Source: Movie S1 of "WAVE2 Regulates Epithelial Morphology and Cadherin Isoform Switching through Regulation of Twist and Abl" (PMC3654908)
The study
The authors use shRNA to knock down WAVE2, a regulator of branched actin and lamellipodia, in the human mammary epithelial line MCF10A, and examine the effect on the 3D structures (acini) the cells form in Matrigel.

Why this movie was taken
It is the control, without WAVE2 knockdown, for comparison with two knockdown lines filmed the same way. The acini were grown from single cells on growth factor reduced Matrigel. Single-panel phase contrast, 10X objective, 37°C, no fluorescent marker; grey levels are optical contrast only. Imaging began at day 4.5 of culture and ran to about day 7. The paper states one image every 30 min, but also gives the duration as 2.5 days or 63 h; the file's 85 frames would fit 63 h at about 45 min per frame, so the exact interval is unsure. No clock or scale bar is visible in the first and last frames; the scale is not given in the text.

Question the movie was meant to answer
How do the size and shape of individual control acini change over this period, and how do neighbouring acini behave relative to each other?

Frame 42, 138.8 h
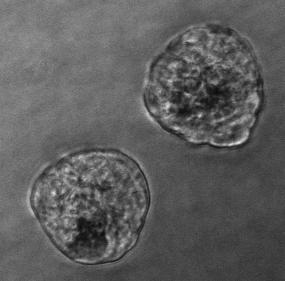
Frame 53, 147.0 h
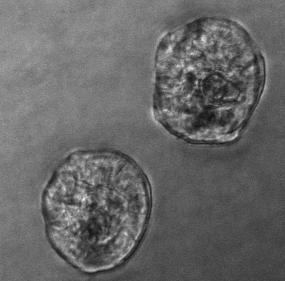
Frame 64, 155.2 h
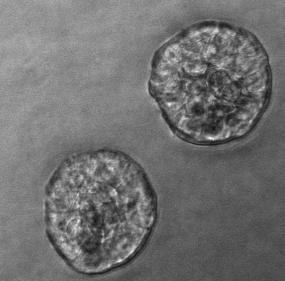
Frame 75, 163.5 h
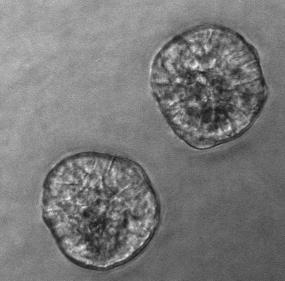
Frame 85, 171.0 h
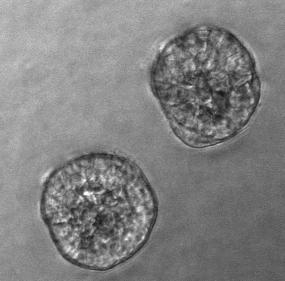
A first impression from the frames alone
A granular tuft erupts outside the rim where a pale peripheral patch lay beforehand. A pale patch lies under this rim segment at about 165-167 h. At 168.0-168.8 h a large granular tuft stands outside the same segment and is mostly gone by 171 h. Over 167.2-168.8 h the opposite corner is pulled in and the acinus narrows about 7%. One reading is a dying or blebbing cell expelled outward, into the matrix, with a contraction of the ball. Outward loss would be notable because cell clearance in MCF10A acini is usually described as inward, during lumen formation. That the patch and the tuft are the same cell is a guess.

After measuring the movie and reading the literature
Short-lived granular cluster outside a normal acinus
Near the end of the control movie, one of two normal breast-cell balls shows a roughly cell-sized cluster of fine granules at its outer edge that appears within one frame and mostly vanishes over the next three; a dying edge cell is the likeliest cause, but death and expulsion were not tested.

What this claim needs first: a death marker, a cell label and focal planes. The movie has none, so death and expulsion cannot be tested. Three parts of the first reader's story that could be tested were not supported: a linked contraction, a newly arising pale patch and, in my own earlier reading, closure of the rim.

What is real is one event in one of two control acini. Frame 80 shows a clean outline; frame 81 shows fine grains straddling it; by frames 84-85 they are nearly gone. Fine-grain signal on that flank rises from at most 6.4 to 16.1 and returns to 4.6, with quiet background and no frame shift. The cluster is about the size of one cell by the Fig 2 bar.

MCF10A acini are usually described as losing cells inward, when the lumen forms. An edge cell breaking up on the matrix side is the likeliest reading here, at about even odds. Several results cut against saying more. The outline after the event is where it was before at 150-165 degrees, and rim movements of 4 px are common in this acinus. The opposite side moves in by about 2.5 px, within ordinary motion, and area shows no step inside a slow shrinkage that began near frame 64. The pale patch is long-standing; followed with the rim, it dims gradually and then drops as the tuft appears. The second acinus gains a smaller fringe at frames 82-84, which could be shared stress, for example from the L15 medium, or shared debris or focus change.

The rivals are therefore serious: a living cell that blebs and withdraws, as a smooth bulge did at frame 23, or debris crossing the focal plane. An automatic rim search ranked the tuft only seventh in its own movie, so it stands out by its granularity to the eye rather than by that score.

Neither knockdown movie shows the same burst and fade at the frames viewed. Both show other bodies outside a rim, which persist or become outgrowths.

The source paper does not discuss it. Fig 2, the figure built from this movie, shows smooth day 7 controls; caspase-3 was imaged only in day 12 central slices. The nearest paper opened reports outward loss of dying cells from MCF10A spheroids under shear, but not in its unstrained controls; another mentions occasional dying-cell dissemination while studying MCF10A spheroids and MDCK cysts. What remains new is one possible unstrained example. I rate it a new case of a known kind, of low interest.

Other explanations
(1) Blebbing of a living cell, later withdrawn: about 0.22. For: the same acinus makes a smooth round bulge at frame 23 that flattens by 24-25, and the outline after the tuft is where it was before. Against: this material is finely granular and appears to disperse.
(2) Debris, or material lying above or below, passing through the focal plane: about 0.22. For: dark grains at 81 become bright haze at 82; the other acinus gains a fringe at 82-84; no lasting rim step. Against: nothing is seen approaching in frames 76-80, and the rim under the tuft darkens in the same frame.
(3) Whole-acinus contraction pushing a cell out: about 0.04. The inward movement opposite is within ordinary rim motion and area has no step.
(4) Imaging artefact: about 0.02. The change is local and there is no frame shift.
These and the best explanation (0.5, which contains the 0.1 for active extrusion) exhaust the listed options. Separate question, whether the pale patch is the same cell: cannot tell; it was there long before, dims gradually and partly survives.

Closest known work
Nearest: PMC9465044 (Friedland 2022; passages opened). Same: MCF10A spheroids in a basement-membrane gel shed single or paired dying cells into the matrix, with caspase-3 signal there. Differs: needs cyclic shear, at day 3-4; unstrained controls showed no extrusion in their movies, though 8 of 54 (day 3) and 8 of 62 (day 11) controls had caspase-positive cells. Left as new here: at most one possible outward loss in an unstrained day 7 control, without a death marker.
PMC6030118 (Ganier 2018; passages opened): reports having noticed occasional dissemination of dying cells while working with MCF10A spheroids and MDCK cysts, and films basal extrusion from MDCK cysts with a centrosome transgene and etoposide. Control 2D MDCK cultures given etoposide extruded 34% of cells basally. Differs: mostly MDCK, drug or transgene, markers used. This further reduces what is new.
PMC7349681 (review; passages opened): vertebrate apoptotic extrusion is typically apical; morphology alone cannot separate mechanisms of basal exit.
PMC4337653 (abstract only): loss of S1P2 shifts extrusion basally.

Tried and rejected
My earlier claim that the rim closes 4-7 px further in is withdrawn: it rested on a noisy dark-rim trace, and the outline test gives no step at 150-165 deg. That outline test pools overlapping windows and may itself be blurred by leftover haze, so it does not prove the rim stayed put. A sector map of outside texture also picked up smooth bulges; its printed table was not returned. An automatic search for newly textured rim regions ranks the tuft only seventh in the main movie, behind ordinary rim motion in other frames, so it gives no event rate and cannot certify absence in the other movies. Horizontal diameter catches the tuft at 81-82. Eight title-and-abstract searches found no report of this event in unstrained control acini; that is weak evidence of absence.

